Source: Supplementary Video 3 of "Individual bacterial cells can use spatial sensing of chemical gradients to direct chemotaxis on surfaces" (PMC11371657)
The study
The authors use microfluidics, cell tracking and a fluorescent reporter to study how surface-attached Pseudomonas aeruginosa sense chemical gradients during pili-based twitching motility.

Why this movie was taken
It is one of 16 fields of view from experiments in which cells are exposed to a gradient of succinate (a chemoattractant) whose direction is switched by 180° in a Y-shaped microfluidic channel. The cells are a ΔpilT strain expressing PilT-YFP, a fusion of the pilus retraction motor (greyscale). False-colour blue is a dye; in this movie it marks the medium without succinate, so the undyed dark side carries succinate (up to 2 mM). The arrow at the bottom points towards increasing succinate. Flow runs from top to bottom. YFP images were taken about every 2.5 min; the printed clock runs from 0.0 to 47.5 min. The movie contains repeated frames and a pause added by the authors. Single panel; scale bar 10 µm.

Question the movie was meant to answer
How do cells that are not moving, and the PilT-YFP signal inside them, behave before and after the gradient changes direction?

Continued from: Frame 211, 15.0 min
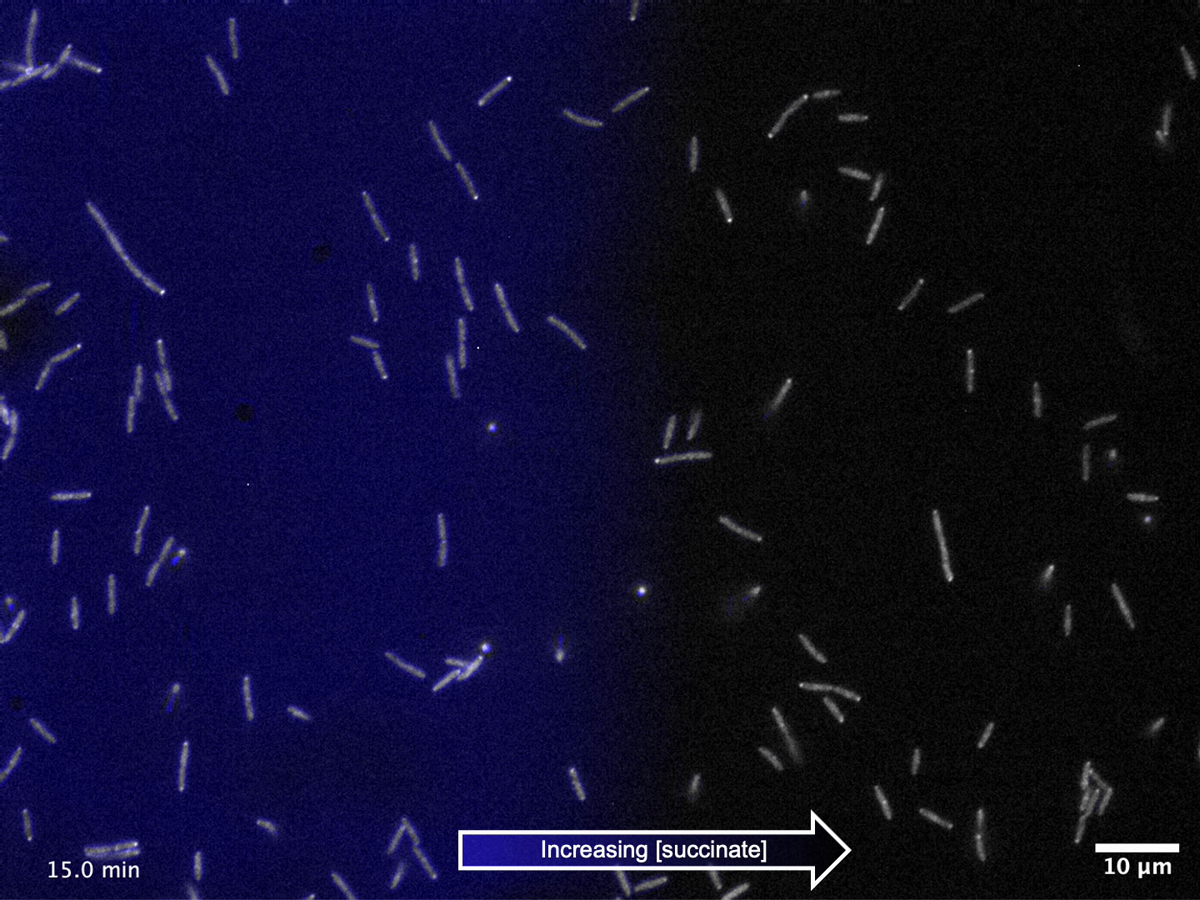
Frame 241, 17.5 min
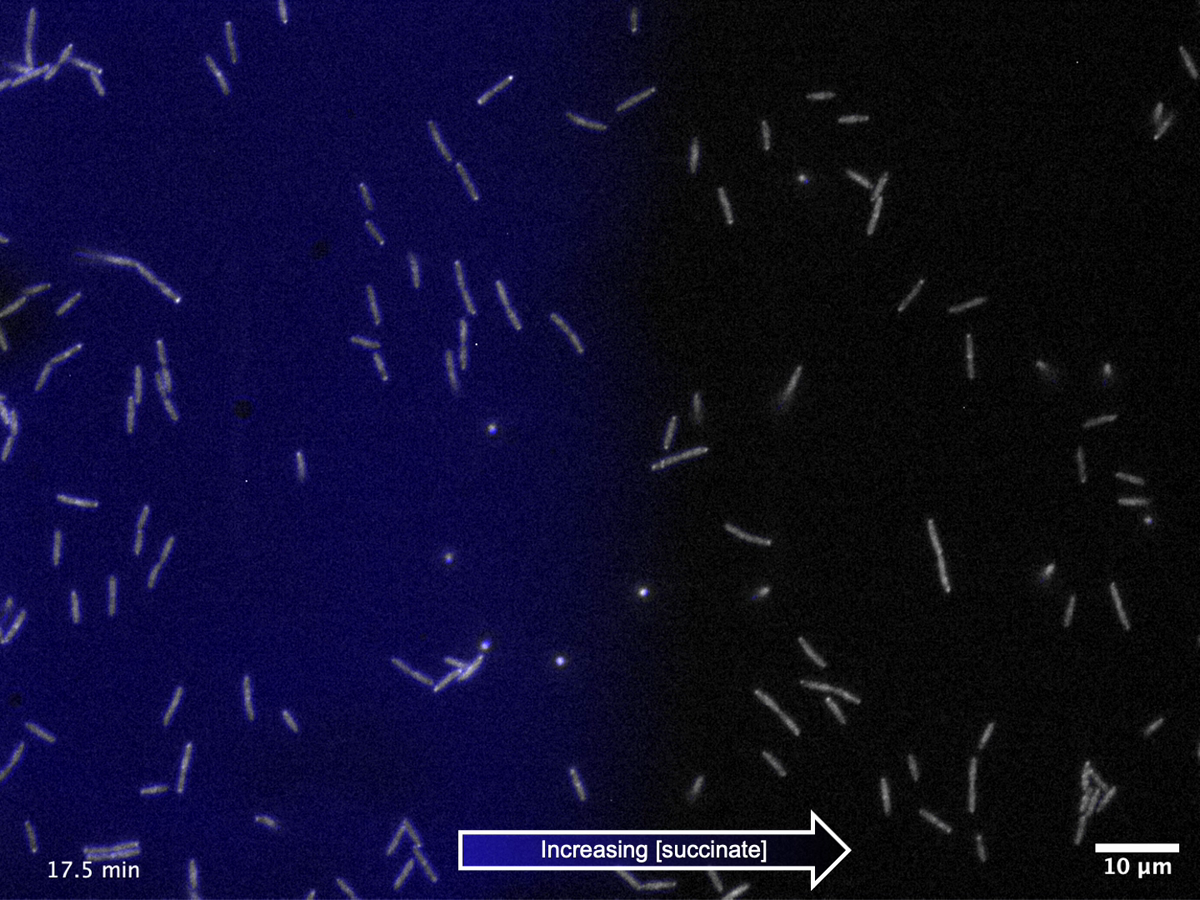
The cells are mostly changing how they hold the surface and dividing, with little travel, and succinate still rises in its original direction. The rod that advanced up-gradient earlier has stalled, remaining a compact bright spot. If it is standing on end, its poles share nearly the same position along the gradient. A low-succinate rod has probably also reared up, because it has given way to a spot near its former downstream pole, while other tilted rods have lain flat.

The longest cell bends near its middle as its rear half lifts out of focus, yet its PilT-YFP-rich pole moves about 2 µm up-gradient. Grip at that pole with a loosened rear would explain this. Another low-succinate rod has split into two, consistent with division.

The rod creeping down-gradient has nearly stopped and pivoted, and its leading spot looks dimmer. PilT may have left, but small focus changes could also weaken it.

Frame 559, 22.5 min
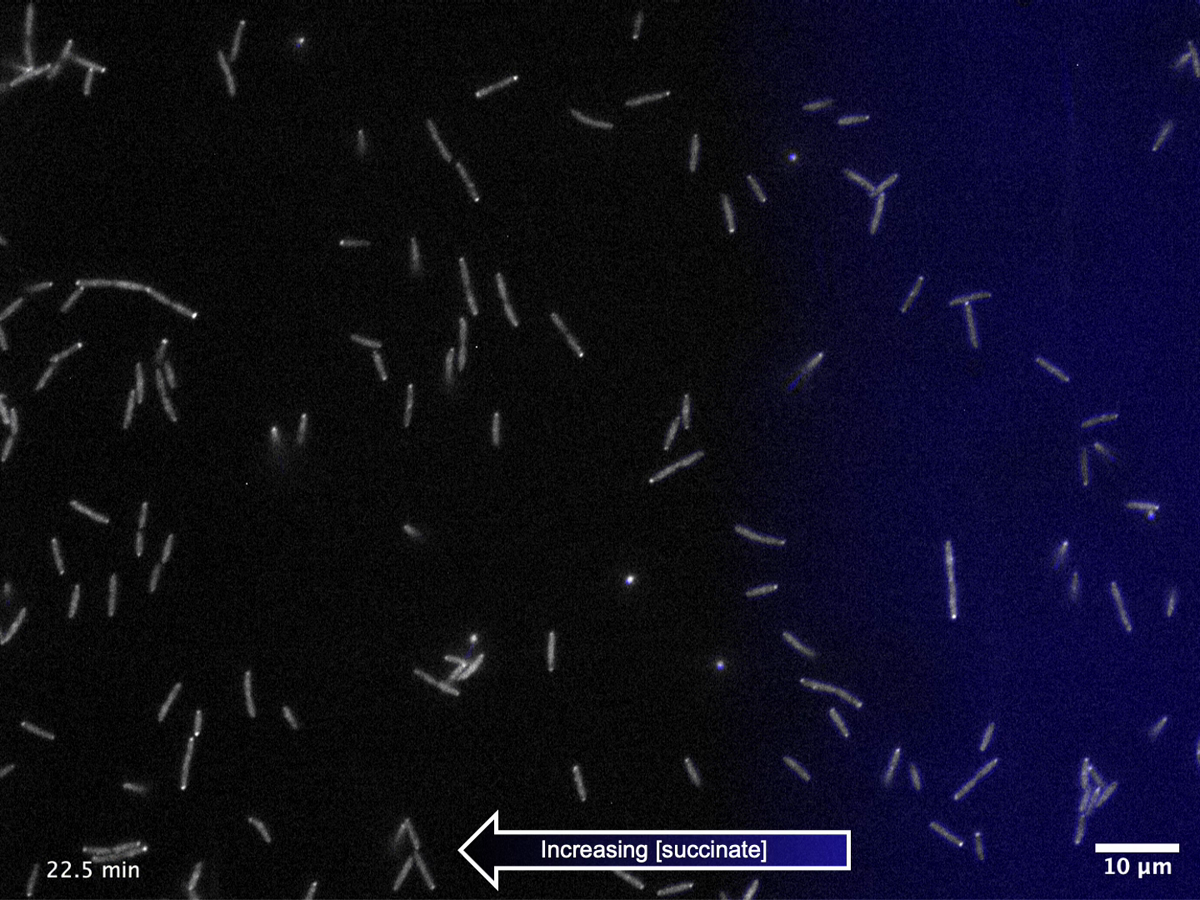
The succinate gradient has now reversed, but most cells have not visibly repolarised. At the pause on the last image before the switch (20.0 min) the authors mark eight cells by their starting polarity: four with no polar PilT, three with one PilT pole and one with two. All eight are coded "correct" and none "incorrect", meaning that the authors scored their later PilT switches as pointing toward the new succinate side, so these are the cells to follow.

Medium with succinate now bathes the formerly low-succinate side. The midpoint of the mixing zone lies roughly 28 µm farther into the former succinate side, and the zone is wider, so cells also experience a change in succinate over time, not just a new direction.

Several nearly stationary rods keep their brighter PilT-YFP spot at the pole that used to face succinate and now faces away. The longest cell has set its rear down again and edged forward with that same pole ahead. The rod that crept down-gradient earlier has regained a bright spot at its old leading pole, which now points toward succinate, so it shows recovery rather than a switch. Some upright cells have given way to flat rods, perhaps disturbed by the changing flow.

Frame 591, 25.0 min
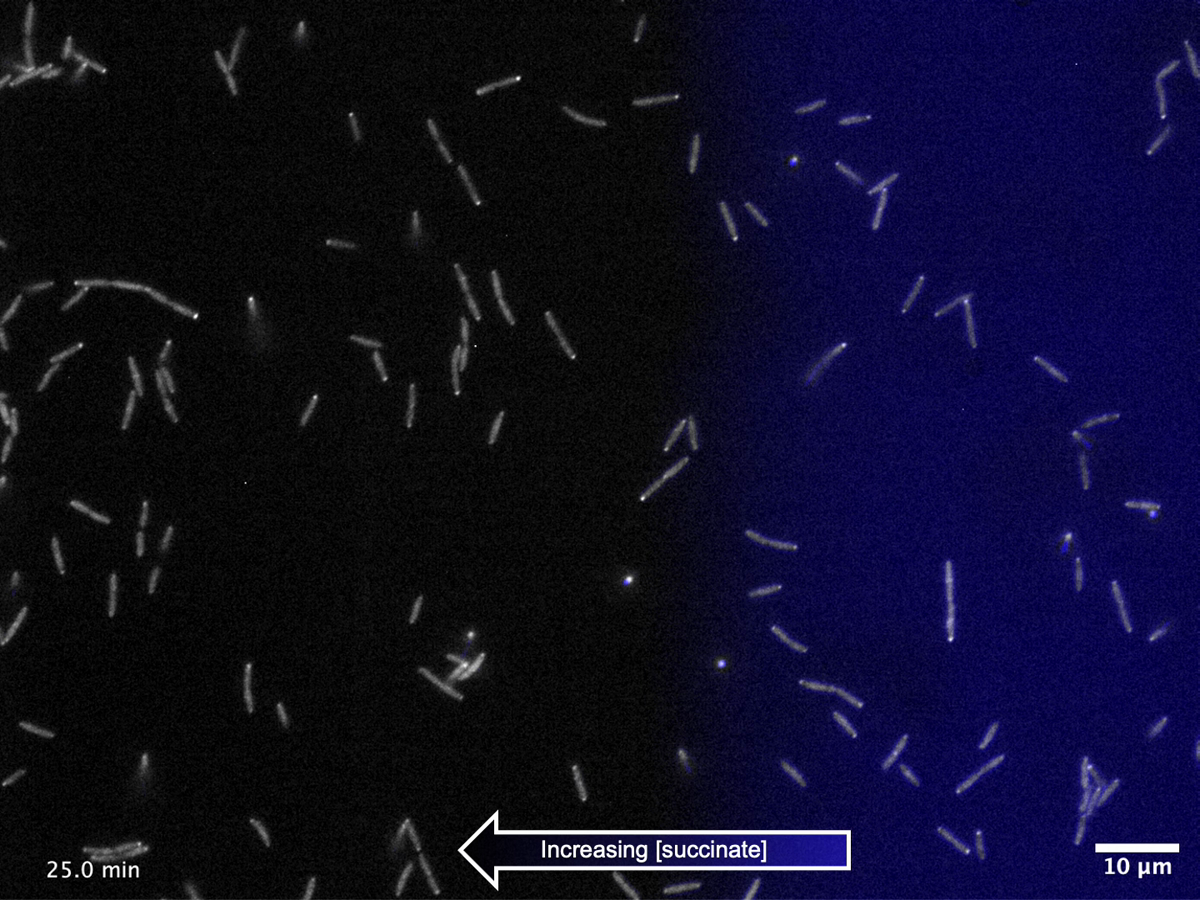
Most cells are still running on the polarity they had before the reversal, but the first have begun to gather PilT at the pole now facing succinate. Two marked rods that had no polar PilT, both on the side losing succinate, now show a spot there. In one, that pole is about 1.5 times as bright as mid-cell, after being about equal to it in the earlier images; in the other, the far pole has tilted out of focus, so the change is less certain.

The midpoint of the mixing zone has moved about 11 µm toward the new succinate side, so cells keep experiencing changes over time as well as a reversed gradient.

Other cells keep old axes. Two rods have moved about 1 and 3 µm away from succinate, each with its brighter PilT-YFP pole ahead. The rod that had recovered its old leading spot has advanced about 2 µm toward succinate. Both directions fit pulling from an already polarised end, so neither is evidence of sensing. A long rod slid over 2 µm downstream, PilT-rich pole first, perhaps aided by flow. The longest cell stayed in place, bent at mid-length, with no clear pole switch.

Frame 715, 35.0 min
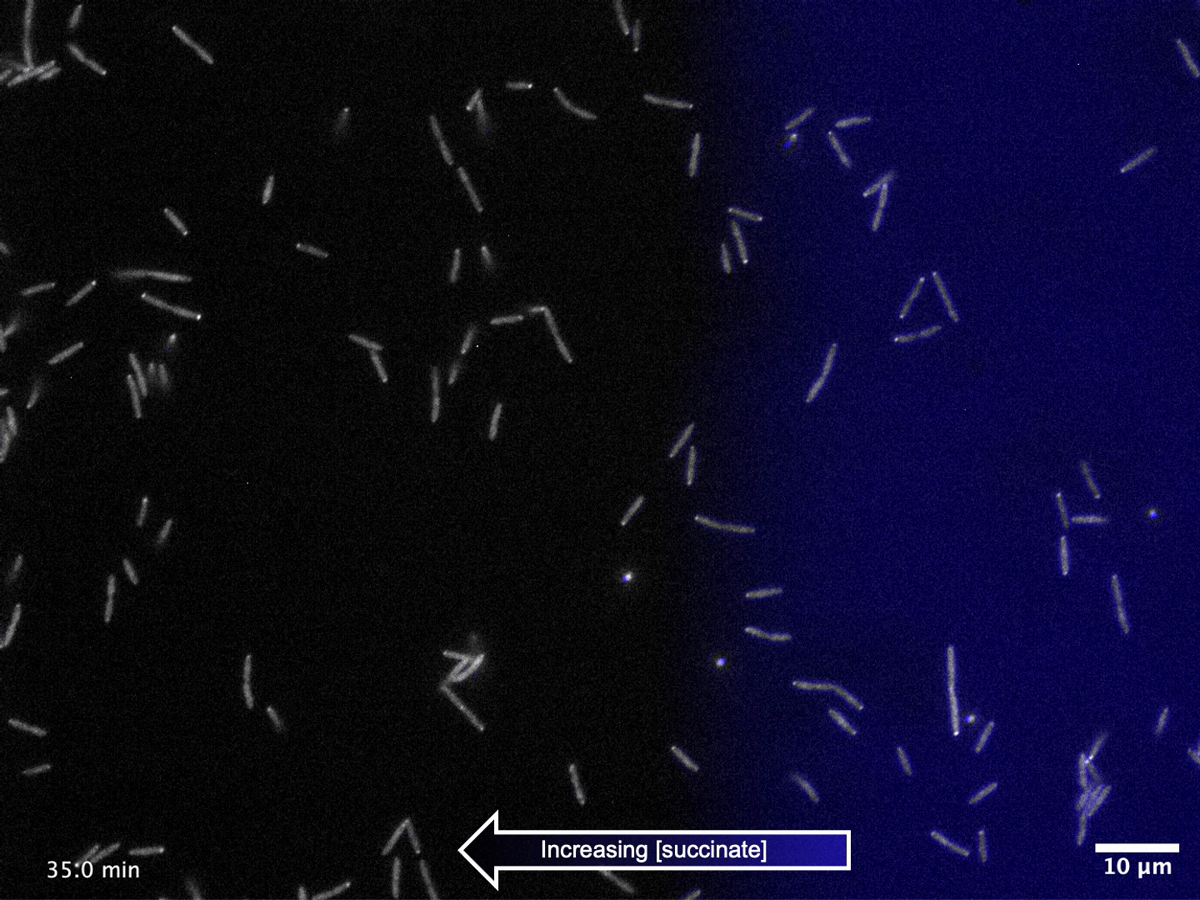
PilT is now moving to the succinate-facing pole in several cells, while growth and division continue. The clearest reversal is at the edge of the mixing zone. A rod that had twitched up the old gradient with its PilT-rich pole ahead put a bright spot on its opposite pole by 27.5 min, then backed about 6 µm toward the new succinate side and slightly upstream. Pilus pulling from a switched pole explains this better than flow.

Nearly stationary cells respond too. A marked, slightly curved rod with no polar PilT before now carries a spot facing succinate, first seen at 27.5 min, and one in a tight cluster showed such a spot at 32.5 min. The marked rod that brightened first stays polarised and has advanced its bright pole over 5 µm toward succinate. On the side that lost succinate, five rods lying across the flow are now clearly brighter toward succinate and none away.

Not every cell switches. A long rod slid about 11 µm downstream, bright pole first. The longest cell separated into two; one daughter keeps its bright old pole facing away but also shows PilT at its new, succinate-facing pole, which division alone could produce. The mixing zone has roughly settled.

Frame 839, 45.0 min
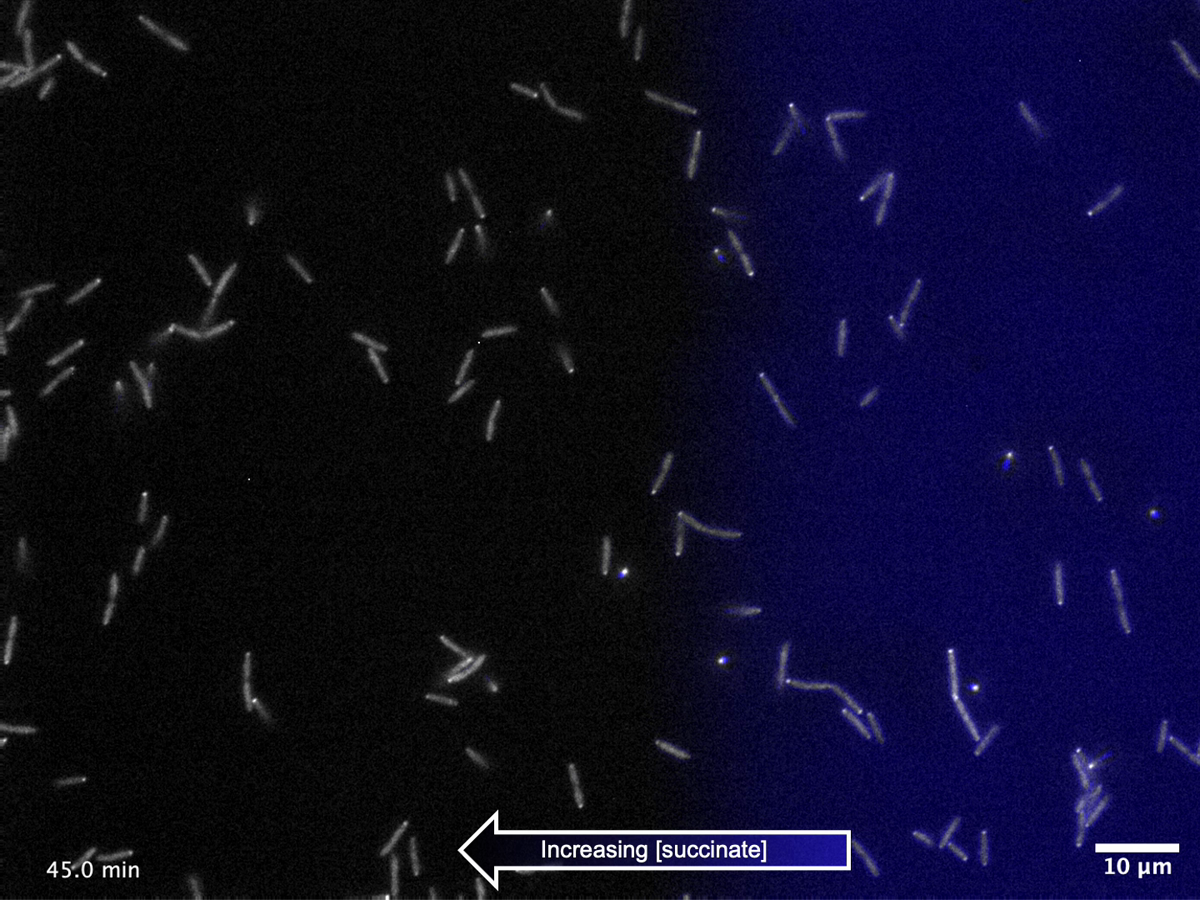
In the now settled gradient, cells on the side that lost succinate have turned their PilT polarity around as a group, though individuals still vary. Among rods lying across the flow there, 7 are clearly brighter toward succinate and 2 away, the reverse of the starting bias.

A marked rod in a small cluster, where succinate has risen rather than fallen, has gained a PilT spot at its succinate-facing pole by 42.5 min while barely moving, so loss of succinate cannot be the trigger there. Another nearly stationary marked rod has lost its old spot and is brighter at the opposite, succinate-facing pole, although that tip touches a neighbour. A rod in a V-shaped pair has steadily brightened at its succinate-facing pole.

The long rod that slid downstream stopped and kinked at mid-length, probably as its daughters separate. PilT-YFP brightened at its upstream pole and then at the kink, which division may explain better than sensing. A short rod nearby crept about 5 µm toward succinate and upstream. The rod that reversed earlier edged nearly 2 µm farther, while a neighbour slid about 8 µm downstream, PilT-rich end first. The daughter whose bright pole faced away can no longer be followed confidently.

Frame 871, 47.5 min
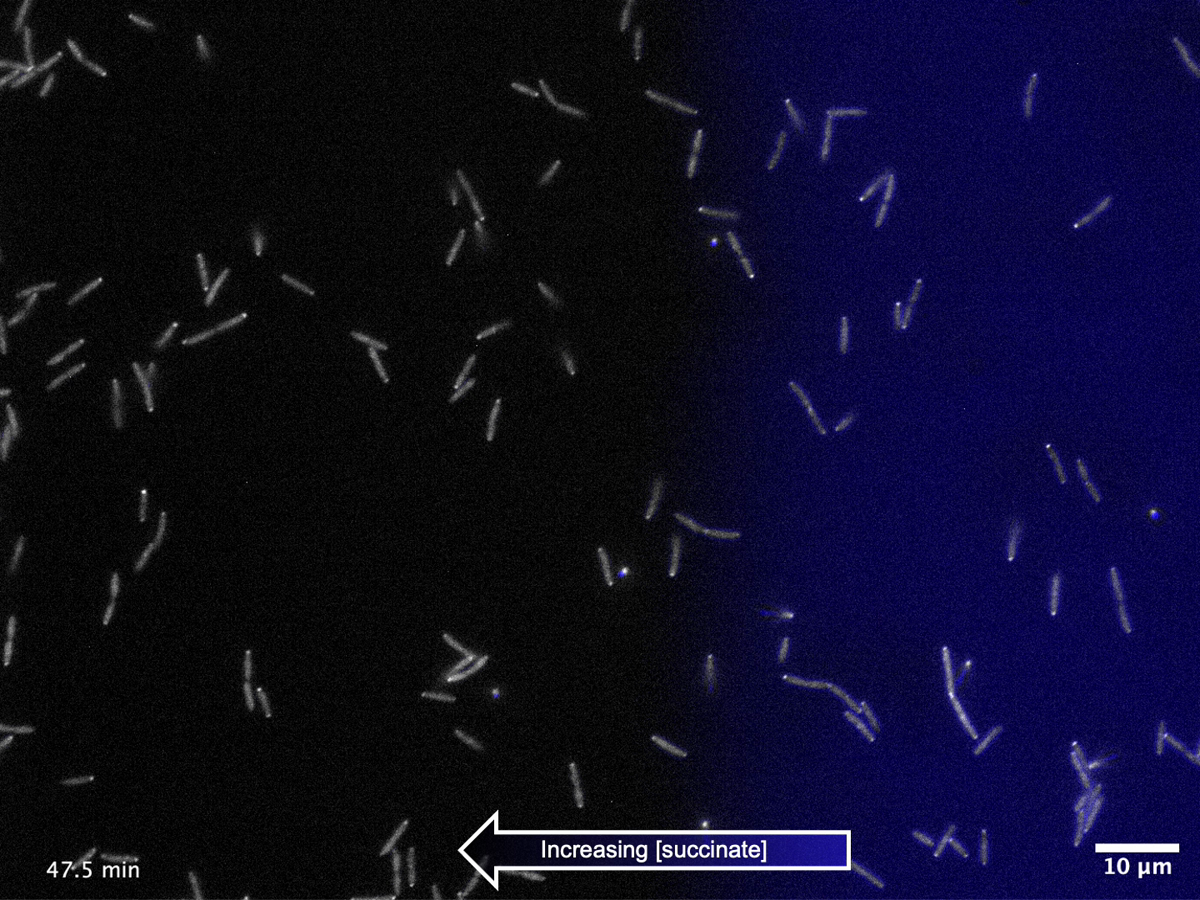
About 25 minutes after the switch, cells on the side that lost succinate still mostly hold their brighter PilT pole toward the new succinate side: of the few rods lying across the flow that can be scored, four clearly face it and one faces away. The new polarity is therefore held rather than flickering.

The V-shaped pair beyond the mixing zone shows this best. It hardly moved, yet one of its rods now has a succinate-facing pole about twice as bright as mid-cell, so its motor gathered there without travel. Partial tilt of the other end makes the exact ratio uncertain. The marked rod in the cluster on the succinate side also keeps its new spot.

Some cells run the other way. A long rod just inside succinate-free medium has slid about 4 µm away from succinate, mostly across the flow. Its formerly bright, succinate-facing pole now trails and looks dimmer, while PilT-YFP appears at mid-length; this is probably a reversal, but an approaching division could explain the central signal. Farther into that medium, another rod moved about 2 µm toward succinate and downstream, PilT-rich pole first. Several compact spots gave way to tilted rods, so some upright cells are probably lying down again.

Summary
*P. aeruginosa* twitches by extending polar type IV pili and retracting them with PilT. Here PilT-YFP fills the cells faintly and gathers at one or both poles. From 0.0 to 20.0 min, succinate rose in the original direction. Most cells travelled little, but they tilted, reared up, lay down, grew and divided, and bright poles faced succinate more often than away. A minority advanced, often with the PilT-rich pole ahead. One moved about 7 µm toward succinate and slightly upstream by 15.0 min, which suggests the fusion can support retraction, although the background does not confirm this.

By 22.5 min the gradient had reversed, and its mixing zone settled by about 35 min, so cells felt a change over time as well as a new direction. Most cells first kept their old polarity. From 25.0 min, individual cells began to gather PilT at the succinate-facing pole, and by 35–47.5 min the side that lost succinate had reversed its overall bias. A few cells also moved or pointed away from succinate.

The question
The movie answers it in part. Before the switch, stationary cells stay alive, grow and divide, and many hold polar PilT-YFP spots. Afterwards, the authors mark eight cells, with no, one or two PilT poles at the start, and code all eight repolarisations as correct, toward the new succinate side. The images support this best in four cells: spots appear at the succinate-facing pole from 25.0 min in one, 27.5 min in a second, 32.5 min in a third and 42.5 min in a fourth, mostly with little prior travel. The rest are weaker because of tilt, division or contact. An unmarked travelling rod also switched poles and reversed toward succinate at 27.5 min.

The response is shared on the side that lost succinate. Among rods lying across the flow, repeated sightings of a clearly brighter pole went from 50 toward the old high side and 18 away, before the switch, to 8 and 28 at 35–47.5 min. Cells on the far, newly succinate-rich side showed no such shift, perhaps because the gradient there is shallow. Wild-type cells reverse only about once in several hours (PMC9734745), so so many turns in one direction are unlikely to be chance. Because cells that barely move repolarise, and at least one did so where succinate had risen, comparison between the two poles is the simplest explanation. The switch also changed succinate over time, so this field alone cannot exclude a temporal cue, and it is one of 16.

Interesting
1. PilT-YFP appeared at mid-length in several kinked or separating rods. New poles may acquire the motor around division, resetting daughter polarity independently of succinate. Moderately sure. Test: image PilT-YFP with a septum marker through division in uniform succinate.

2. Cells lengthened and divided after losing succinate. A nearly stationary rod with a mid-length bend on the newly succinate-free side was longer at 47.5 than at 25.0 min. Other nutrients or stored reserves may sustain growth, so succinate could guide movement without limiting growth here. Fairly sure of the lengthening, unsure of the cause. Test: measure growth rates at several succinate concentrations, with and without other carbon sources.

3. Rods repeatedly became compact spots or tilted, then lay flat. Standing on one pole may help cells reorient or leave, and would change how the gradient falls across the body. Moderately sure of standing, unsure of function. Test: three-dimensional imaging with labelled pili, comparing pilus-deficient cells and different flow rates.

